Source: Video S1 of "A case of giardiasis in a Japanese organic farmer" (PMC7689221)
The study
The authors describe one patient, a 61-year-old man in Japan with a 2-month history of colicky abdominal pain and watery diarrhea. He had begun organic farming with cattle manure 1 year earlier. They examined him, ran blood tests and abdominal computed tomography, and looked at his stool under a microscope to find the cause.

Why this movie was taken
It is the only video of the report and accompanies a still image of a fecal smear (direct smear, 400× magnification). It appears to show the same kind of preparation; its own caption gives no details, so its magnification is assumed rather than stated. It is a single-panel light microscope view with a greenish background. No fluorescent marker or stain is mentioned, and the colour does not report anything specific. The frame interval, playback speed and scale are not given, and no clock or scale bar is visible in the frames supplied. About half of the frames are duplicates.

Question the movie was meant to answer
What is present in the patient's fecal smear, and what do its shape and behaviour over time show about what it is?

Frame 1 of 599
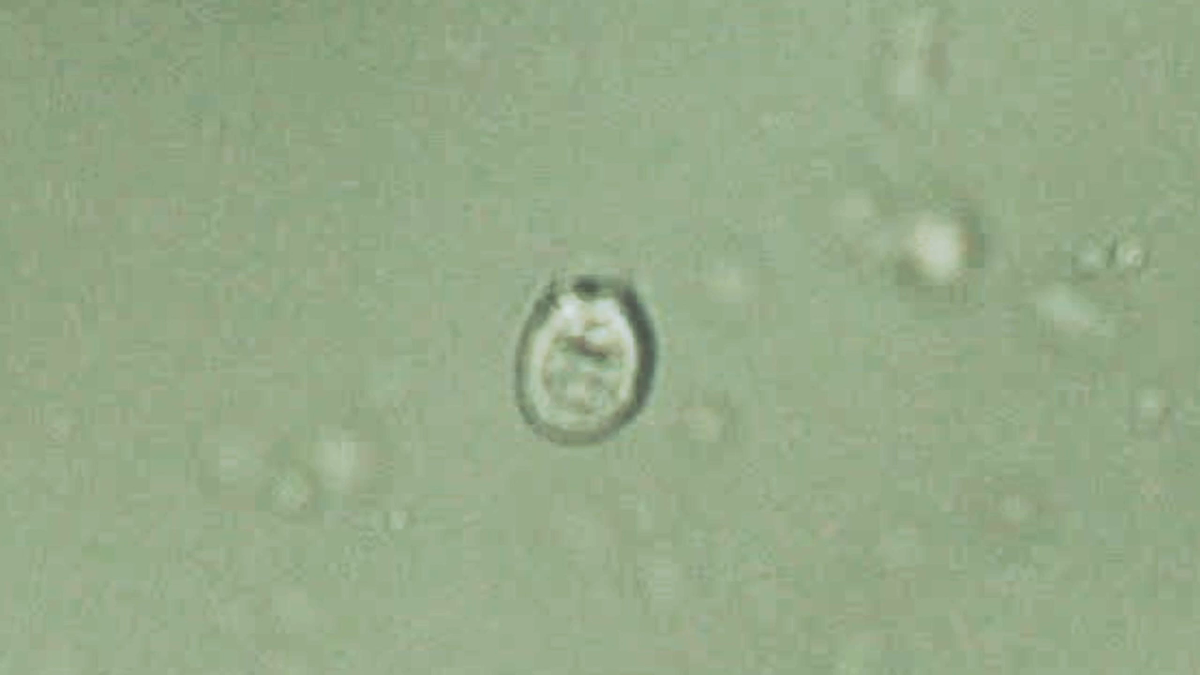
The specimen is an unstained direct smear of the patient's watery stool, a fluid in which a live parasite can keep moving and show its identity by shape and motion. One discrete cell lies among far smaller, mostly out-of-focus particles, probably bacteria and fecal debris. It is broadly egg-shaped, blunt at one end and tapering at the other, with a smooth, strongly refractile edge and uneven contents, including an oblique dark bar nearer the tapered end. Short, faint projections at that end could be flagella, but one still cannot establish this.

This outline, with cattle-manure exposure and prolonged watery diarrhea, makes a Giardia trophozoite my leading guess. In Giardia, the broad anterior carries a ventral adhesive disc that grips the small-intestinal epithelium, and four pairs of flagella drive swimming; on that reading, the bar would probably be the median body, a microtubule bundle. I cannot resolve paired nuclei or a disc here, and size is unknown, so a cyst, another flagellate or a ciliate remains possible.

The cell is intact, with a continuous boundary. The movie now tests whether it is alive: beating appendages and self-driven tumbling would favour a trophozoite, whereas passive drift would fit a cyst or dead cell.

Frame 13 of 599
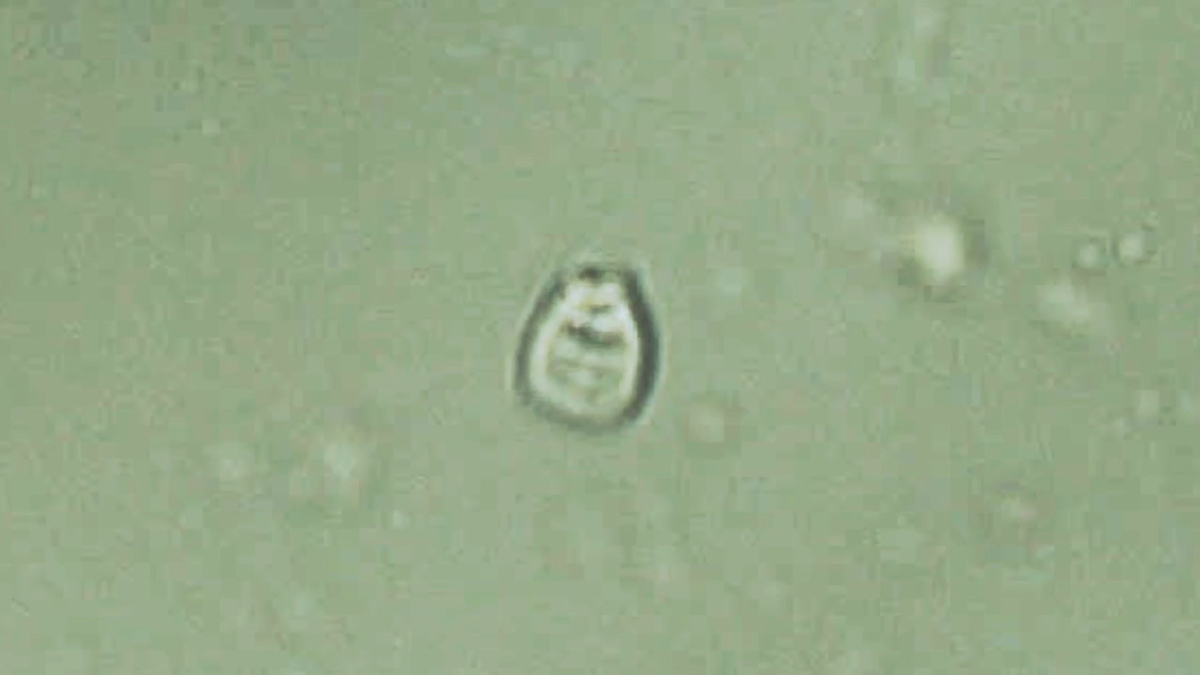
The cell is probably alive and turning in place: its outline changes gradually from egg-shaped to more distinctly pear-shaped, with straighter sides converging on a narrow, blunt tip. The oblique dark bar comes to lie more nearly crosswise, and a second, smaller band shows between it and the tip. Surrounding debris hardly moves while the cell shifts slightly toward its tapered end, so flow of the whole fluid is an unlikely cause.

A Giardia trophozoite has a microtubule-stiffened, flattened body, so on that reading a roll or tilt that shows a different face explains the change better than true squeezing. A more deformable protist could instead be reshaping itself, and a small focus change may contribute to the internal pattern.

The pear outline modestly strengthens the trophozoite reading and weakens a cyst, whose wall usually holds a fixed oval. The flagella remain unresolved and no beat is visible, so what drives the motion is still inferred.

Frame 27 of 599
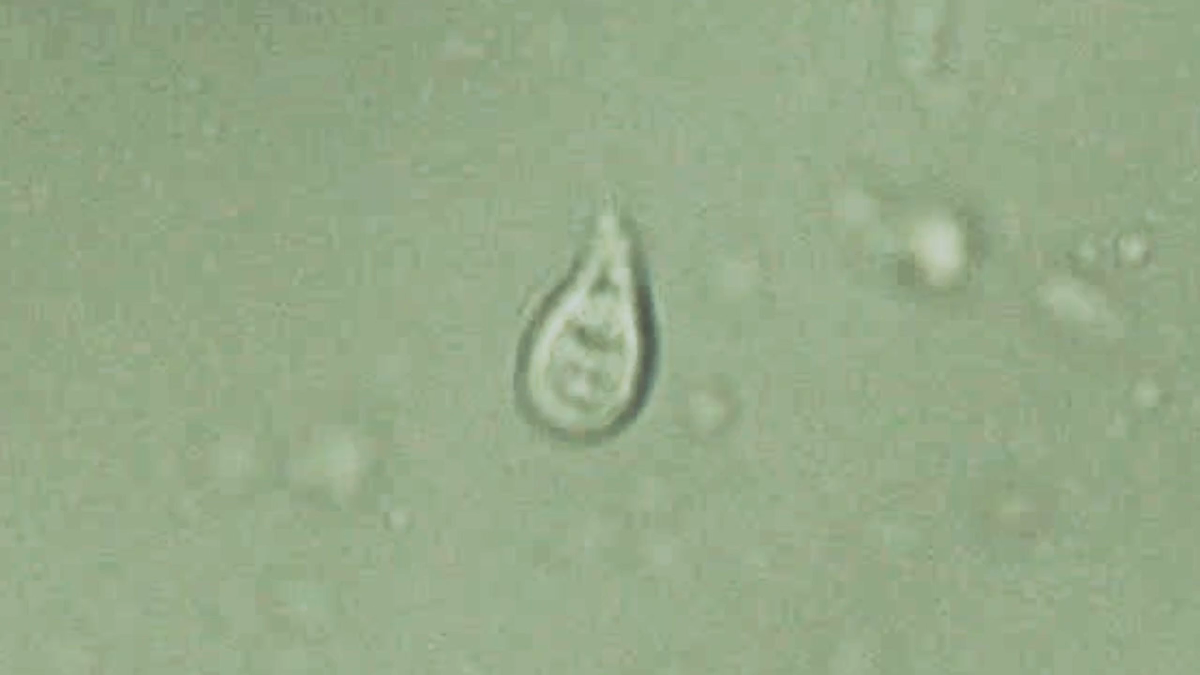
The cell abruptly straightens its narrow end, probably the tail of a Giardia trophozoite unbending. It holds the short, blunt-ended pear shape almost unchanged for most of the interval, then passes through a half-open neck to a long teardrop with a slender tip within two frames. As the tail opens, the flattened, oblique broad end rounds up and drops back away from the tail by nearly a tenth of the body length, while the dark bar persists and debris barely moves. The whole body therefore rocks with the tail stroke, which is a movement of a live cell rather than drift.

This corrects my earlier preference for a roll alone: the blunt end was more likely a tail bent out of the focal plane and foreshortened, with the front tilted by the bend. In other studies, Giardia flexes its tail dorsally using caudal microtubule structures, possibly aided by the median body, which helps it manoeuvre and detach. The bar's position fits a median body. Extension of a contractile protist remains an alternative.

A fixed-walled cyst is now very unlikely. The rocking front also suggests that the cell is not yet held flat by its front. The fine tip may include caudal flagella, but I cannot separate them or confirm paired nuclei.

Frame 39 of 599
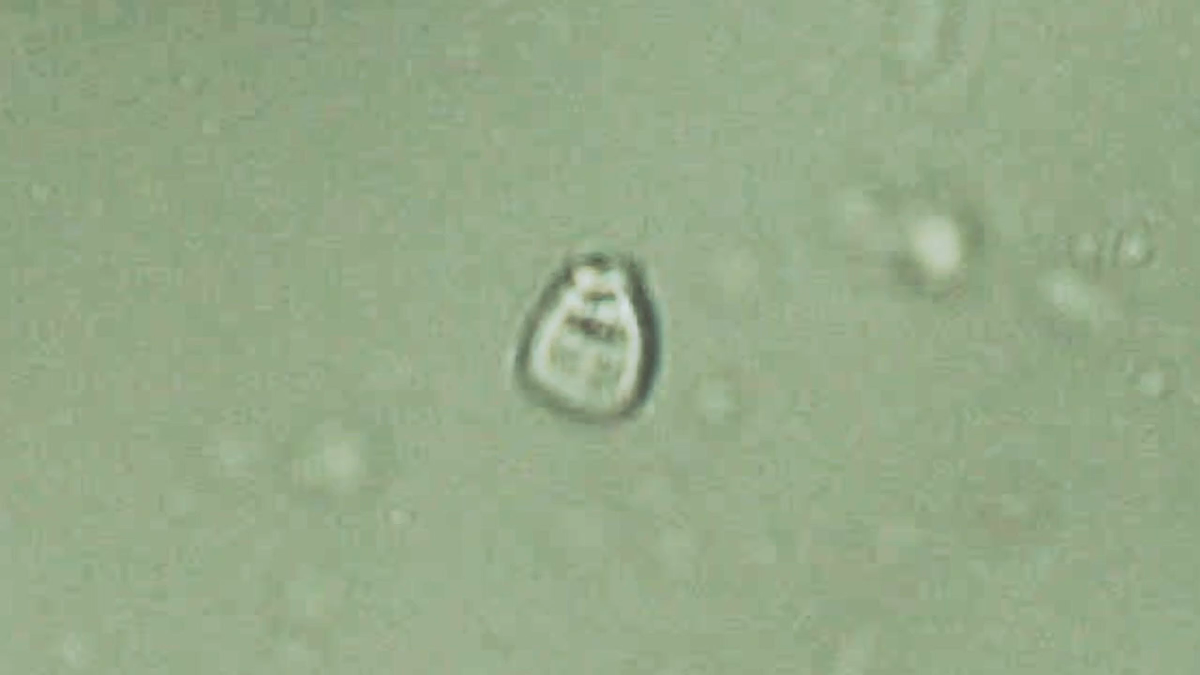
The cell flexes its tail repeatedly: the narrow end folds, straightens fully again, then folds and stays folded through the current frame. Each switch takes only a few frames. When folded, the end becomes a blunt cap with small, highly refractile knobs, as expected if the tail is bent out of the focal plane and seen nearly end-on. The straightening in my last note was therefore one stroke of a recurring movement.

At full extension, a faint hair-like process reaches beyond the tip, probably one or more caudal flagella. In other work, Giardia's tail flexion involves caudal axonemes and associated microtubules; which structures drive it here is not visible.

The front recoils with the tail: it is round and far forward when the tail is out, and as the last fold is held it flattens, turns oblique and creeps toward the tail by about a tenth of the body length. This repeats the tilt seen before the first opening, so the fold probably tips a front that is not firmly held. In that tilted pose two greyish patches lie side by side in the front half and could be paired nuclei, but they remain unresolved. The rapid, reversible bending strengthens the Giardia trophozoite reading over a generally contractile protist.

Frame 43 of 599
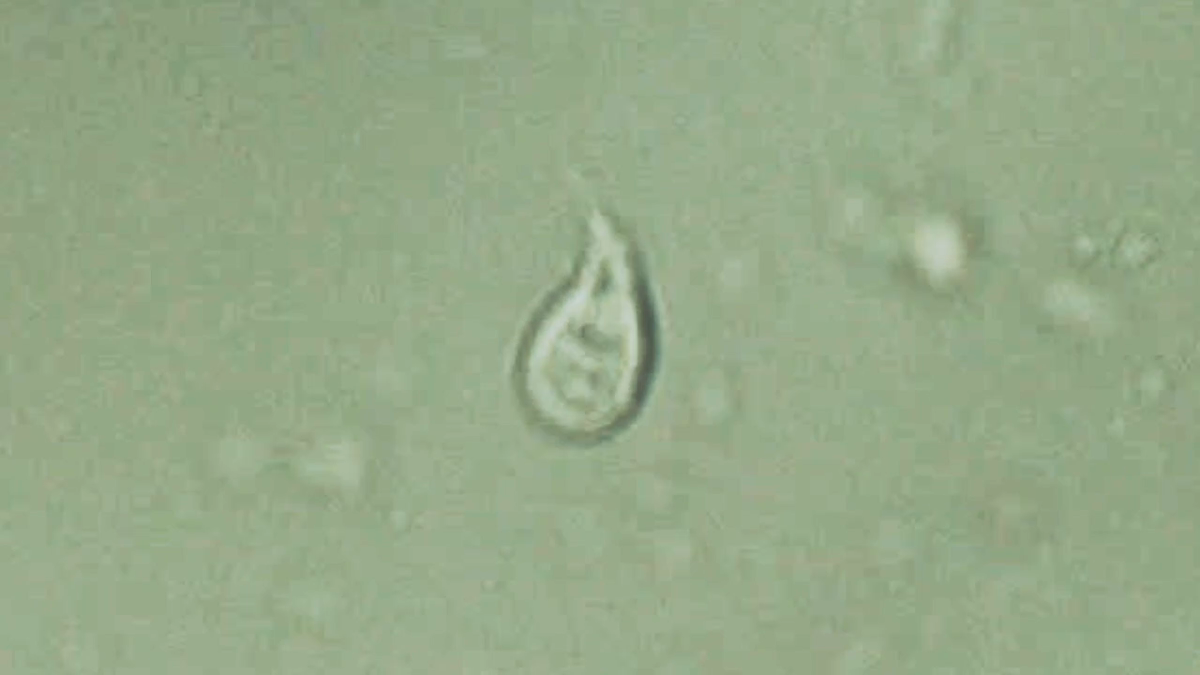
The cell unbends its tail in another rapid stroke, supporting a Giardia trophozoite's recurring tail flexion. It holds the fold through most of the interval, then the refractile tip swings out beside the blunt end and, one frame later, the whole tail is extended, slightly curved, with a faint process beyond it that is probably caudal flagella. The intermediate pose fits a bent tail swinging back into view better than a tip growing outward.

The front also rounds up and shifts slightly away from the tail while debris stays still, so the body probably levels out or is pushed forward as the tail opens. At this scale viscosity stops any coasting, and simply retracing a bend gives little net travel, so real progress would need other flagella or an asymmetric stroke.

The dark bar fades as the tail straightens, so the fold or tilt may create part of what I called a median body. The two front patches also change pattern, leaving paired nuclei unconfirmed.

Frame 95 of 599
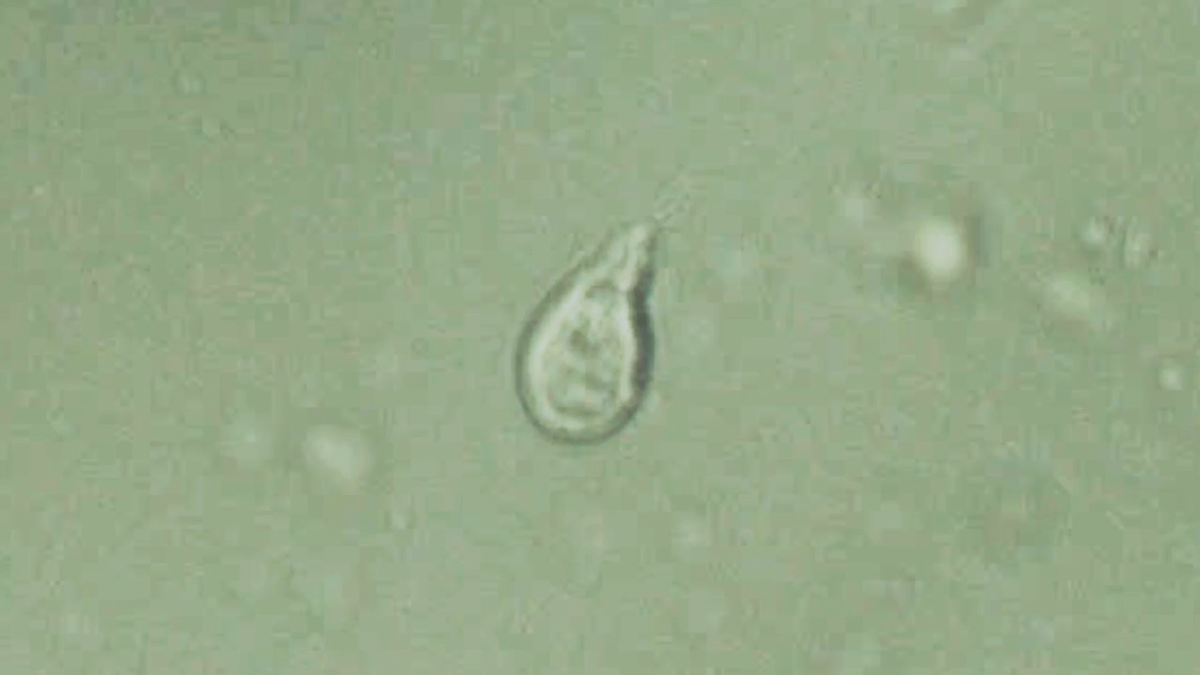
The cell keeps flexing its tail without travelling, through at least three full folds that all reopen, one of them lasting only about a frame, and several partial dips between them. Most switches take one or two frames. Something about the front has changed: earlier it recoiled by about a tenth of the body length with each fold, but after the first few frames here it hardly moves, even during the full folds. Small suspended particles meanwhile creep slowly toward the tail side past larger debris that stays put. A Giardia trophozoite that has just seated its ventral disc on the glass would behave this way, but simple sticking would look the same. In other work, attachment to glass takes only about a second to several seconds [PMC3150270].

At the last opening the tail leans to one side and its edge becomes wavy, so it can also bend in the plane of view. Fine, diverging filaments now extend past the tip, best read as a pair of caudal flagella; fainter lines beside the tail may be another pair. This is the strongest sign so far of a flagellate rather than a ciliate, although I cannot count eight flagella.

The dark bar stays patchy through the folds, so folding alone does not explain its changes; tilt or focus probably contributes. The paired nuclei remain unresolved.

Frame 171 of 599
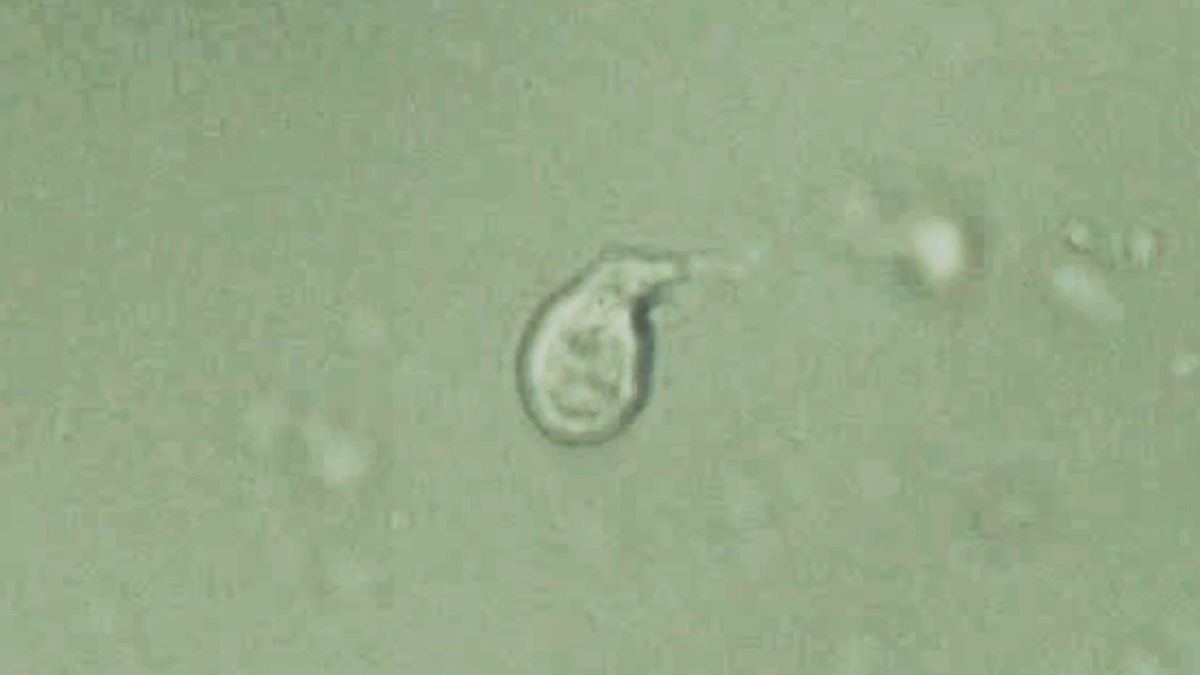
The cell bends its tail sideways and holds it there, and while the hook is held its base beats. Within a few frames of the start the tail swings to one side, and the hook is then kept. The outer shoulder of the hook meanwhile alternates between a smooth curve and a sharp corner about once every four frames, and the body contents just in front of it change at the same rhythm, whereas the front and the surroundings show no such rhythm. This is the first rhythmic activity that can be followed. In a Giardia trophozoite the likely source is a pair of ventral or posterolateral flagella beating beneath or beside the tail base, although flexing of the tail base itself would look similar. In other work, the ventral flagella beat at about 9 Hz and keep beating while the disc is attached [PMC3150270]. At 30 frames per second, which is not stated, this rhythm would be near 8 Hz; a faster beat sampled too slowly could look the same.

In other work, Giardia's lateral tail bending helps it steer. Here the broad end neither turns nor advances, which favours an anchored front, by the disc or by simple sticking.

Beyond the tip, fine filaments look spread or drawn into a trailing strand, probably caudal flagella. The inner patches lie roughly one behind the other, giving no support for side-by-side nuclei. If the cell lies partly on edge, this bend could instead be dorsal flexion.

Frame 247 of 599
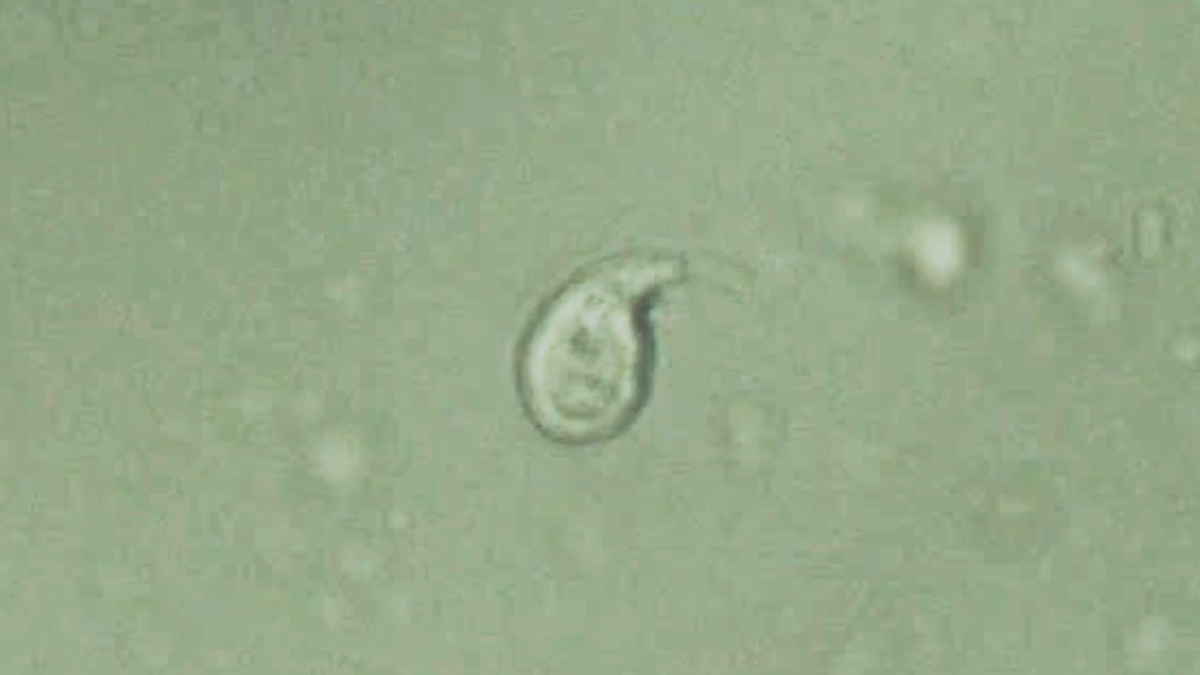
The cell keeps its tail hooked at every sampled moment while the base of the hook goes on beating, so it holds a posture with its flagellar machinery running. The outer shoulder still switches between a corner and an even curve about once every four frames, slightly more slowly than before, and the interior beside it changes in step; the front stays still. A held bend could mean sustained tension along the caudal microtubules of a Giardia trophozoite, or a tail tip stuck to the glass, with the rhythm produced separately by flagella at the tail base.

The filaments beyond the tip go from a nearly straight trailing strand to curved, separate arcs, without a rhythm that can be followed. Flagella are stiff enough that thermal jostling alone is unlikely to curve them this much. In other work, Giardia's caudal flagella mostly follow the tail, whereas its ventral pair beats in waves and continues during attachment [PMC3150270]. That contrast fits a beat at the shoulder without a regular one at the tip, but no filament can be traced to its origin.

Two dark internal patches are clearer but still lie one behind the other, so paired nuclei remain unconfirmed.

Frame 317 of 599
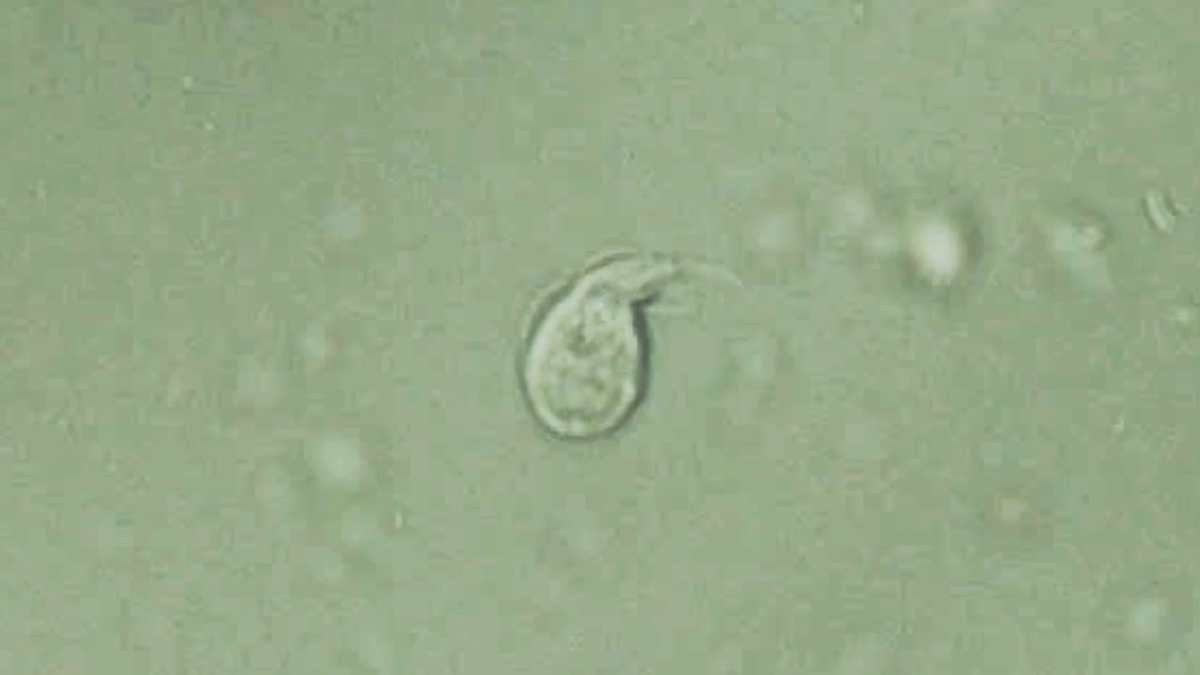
The cell works its tail base rhythmically while keeping the hook, so the posture is stable but not inert. The outer shoulder keeps alternating between a corner and a smooth curve about once every four frames, with the nearby interior in step, so any single sharpening is one phase of a repeating beat rather than a lasting adjustment. The persistence of this rhythm through the long hook points to flagella of a Giardia trophozoite beating at the tail base. It also means the base is free, although a stuck tip could still hold the hook.

In the last few frames the thick dark margin thins, the body looks narrower and its contents become granular. This is probably the focus moving to a different level, although a small roll would look similar. At this level a second thin contour stands along the outer flank. It could be a flagellum lying alongside, in the right place to produce the beat at the shoulder, or the edge of the body.

Fine filaments now show beyond the tip and beside the inner notch of the hook. Such separate positions fit several flagella, perhaps caudal plus posterolateral or ventral ones, though I cannot trace their origins. The cell still does not travel, and its inner patches do not resolve into paired nuclei.

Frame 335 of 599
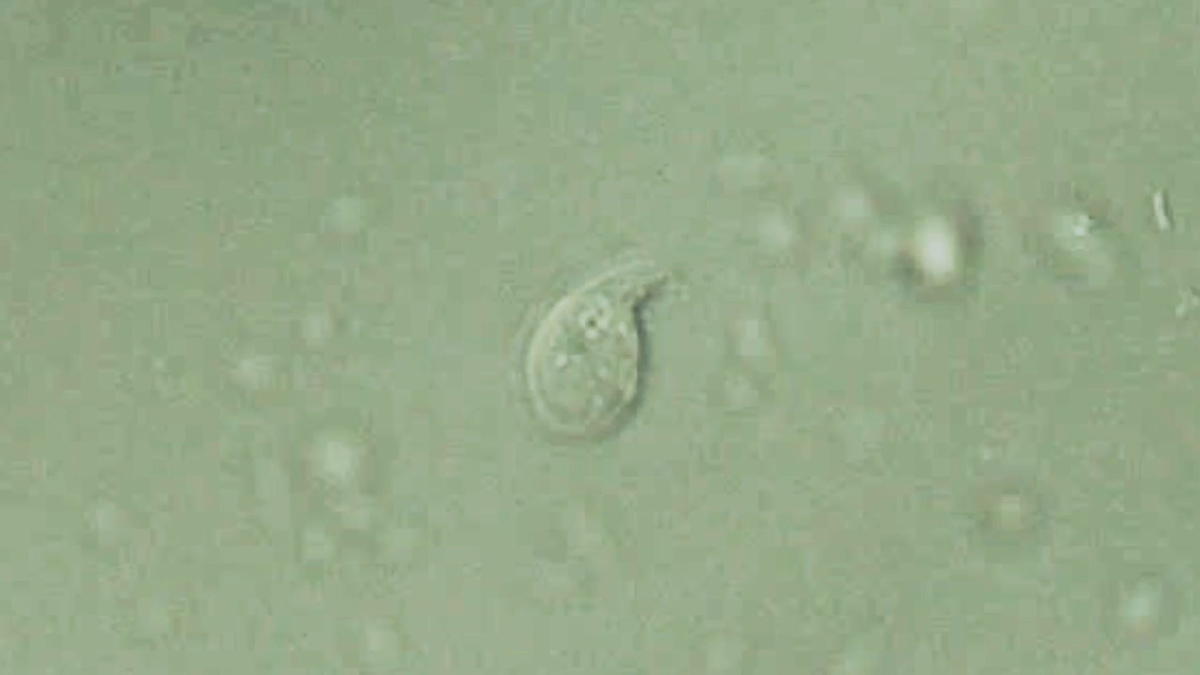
The focal plane moves to a different level of the cell, while its tail stays hooked and its front stays put. The refractile margin fades gradually as bright granules sharpen inside, and nearby debris also changes in clarity, so this is mainly refocusing rather than loss of membrane or cell death.

The new level shows a small cluster of refractile granules around a dark spot near the tail base, with others scattered forward. These could be vesicles or stored material. The cluster is probably too far back for the nuclei of a Giardia trophozoite, which lie in the front half. The larger dark patch breaks up here, weakening my median-body label.

Early on, faint filaments diverge from the outer shoulder, well before the tail tip, exactly where the rhythmic beat was seen. That supports more than one flagellar pair, possibly including posterolateral or ventral flagella, and makes flagella a likelier source of the beat than bending of the tail wall. The long strand beyond the tip then disappears, probably out of focus. Neither a disc nor paired nuclei is resolved.

